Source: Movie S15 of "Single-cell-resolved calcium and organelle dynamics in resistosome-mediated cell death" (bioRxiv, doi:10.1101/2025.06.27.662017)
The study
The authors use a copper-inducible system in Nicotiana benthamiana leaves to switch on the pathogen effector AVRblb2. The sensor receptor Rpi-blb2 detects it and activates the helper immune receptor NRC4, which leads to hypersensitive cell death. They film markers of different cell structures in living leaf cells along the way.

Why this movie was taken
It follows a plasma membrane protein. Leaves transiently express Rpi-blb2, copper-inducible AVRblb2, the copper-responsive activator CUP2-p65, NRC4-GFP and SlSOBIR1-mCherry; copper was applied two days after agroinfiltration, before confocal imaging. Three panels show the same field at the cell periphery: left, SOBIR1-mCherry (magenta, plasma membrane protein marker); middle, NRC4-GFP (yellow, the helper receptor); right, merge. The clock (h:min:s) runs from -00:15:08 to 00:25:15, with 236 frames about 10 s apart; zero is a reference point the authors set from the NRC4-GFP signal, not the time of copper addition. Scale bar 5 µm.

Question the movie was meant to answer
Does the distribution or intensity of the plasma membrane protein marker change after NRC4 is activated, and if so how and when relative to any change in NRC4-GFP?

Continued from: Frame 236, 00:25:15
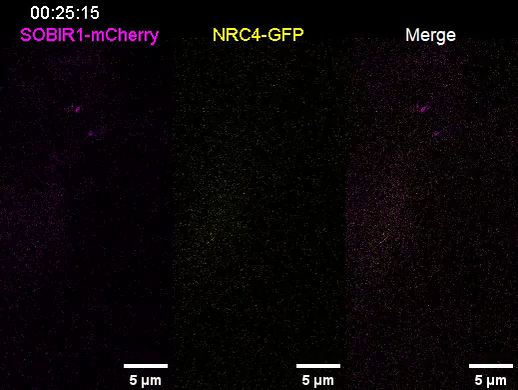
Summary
In this system, copper induces AVRblb2, Rpi-blb2 senses it, and NRC4 is activated; other work says NRC4 then forms calcium-permeable resistosomes. From -15:08, SOBIR1 forms a continuous plasma membrane sheet over mobile cortical cytoplasm containing diffuse NRC4. Fixed SOBIR1 spots appear from about -01:02. At -00:11 an NRC4 focus appears at one site and grows into a Y-shaped patch by about 01:00, later a cup and then a compact body; thin NRC4 threads follow. By about 01:30 NRC4's layout stops reshuffling, so streaming has probably ceased. The SOBIR1 sheet stays continuous until about 05:50, gains round gaps by about 06:40 and is a mesh by 08:25. By 10:59 it is islands and bridges holding confined NRC4, and then barely changes. The surface is probably detaching patchily from the wall, though swollen compartments pressing from beneath could look similar. From 18:02 both markers fade, and by 18:54 most signal is gone, through protoplast shrinkage, focal drift or membrane breakdown. A companion cell stained with a membrane dye loses both signals just as fast, some 14 minutes after zero, which favours collapse. A dim patch remains, blurring by 25:15, with no recovery.

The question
The movie answers this partly. SOBIR1's distribution clearly changes: an even sheet (-15:08) gains fixed spots (01:32), then becomes a mesh (08:25) and islands (16:40). Lasting sheet disruption follows NRC4's reorganisation by roughly 6-7 minutes. The spots, however, first appear about 50 s before NRC4's visible focus, so not every SOBIR1 change comes second. They lie apart from NRC4's main patch, but about half carry a small local excess of NRC4. Intensity is less clear, because several dips reversed with focus; the steep joint loss from 18:02 to 18:54 did not broadly recover, but cannot be equated with protein loss. In the companion cell the dye stayed a continuous sheet until that final fade, so the mesh may not occur in every cell or may not show with every marker. One cell without an uninduced or NRC4-deficient control cannot establish cause.

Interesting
1. Several early SOBIR1 spots (01:32) match island corners at 16:40. They may mark membrane-wall attachments that resist detachment; static SOBIR1 microdomains, known from elicitor responses (PMC8442688), and stalled endosomes are alternatives. Fixed position and some shared NRC4 are fairly certain, identity is not. Test with a wall stain, endosome and ER-plasma membrane contact-site markers, and plasmolysis.

2. NRC4's main structure grows at one site and stays there, changing from Y to cup to compact body, largely without SOBIR1, while one NRC4 thread probably persists to become a strand bridging a gap. The body may wrap an organelle or membrane fold rather than be a simple resistosome cluster. Confidence is low to moderate. Test with organelle markers, fast z-stacks, correlative electron microscopy and an NRC4 mutant unable to form resistosomes.

3. NRC4's cytoplasmic layout stops reshuffling by about 01:30, some five minutes before the SOBIR1 sheet breaks and more than sixteen before the signals fade. Motility may fail well before membrane integrity does, in line with companion cells whose actin cables and ER network are largely lost around zero. The arrest is fairly certain; its cause and the timing of rupture are unknown here. Test by imaging actin, calcium and ATP sensors with a membrane-impermeant dye in z-stacks.

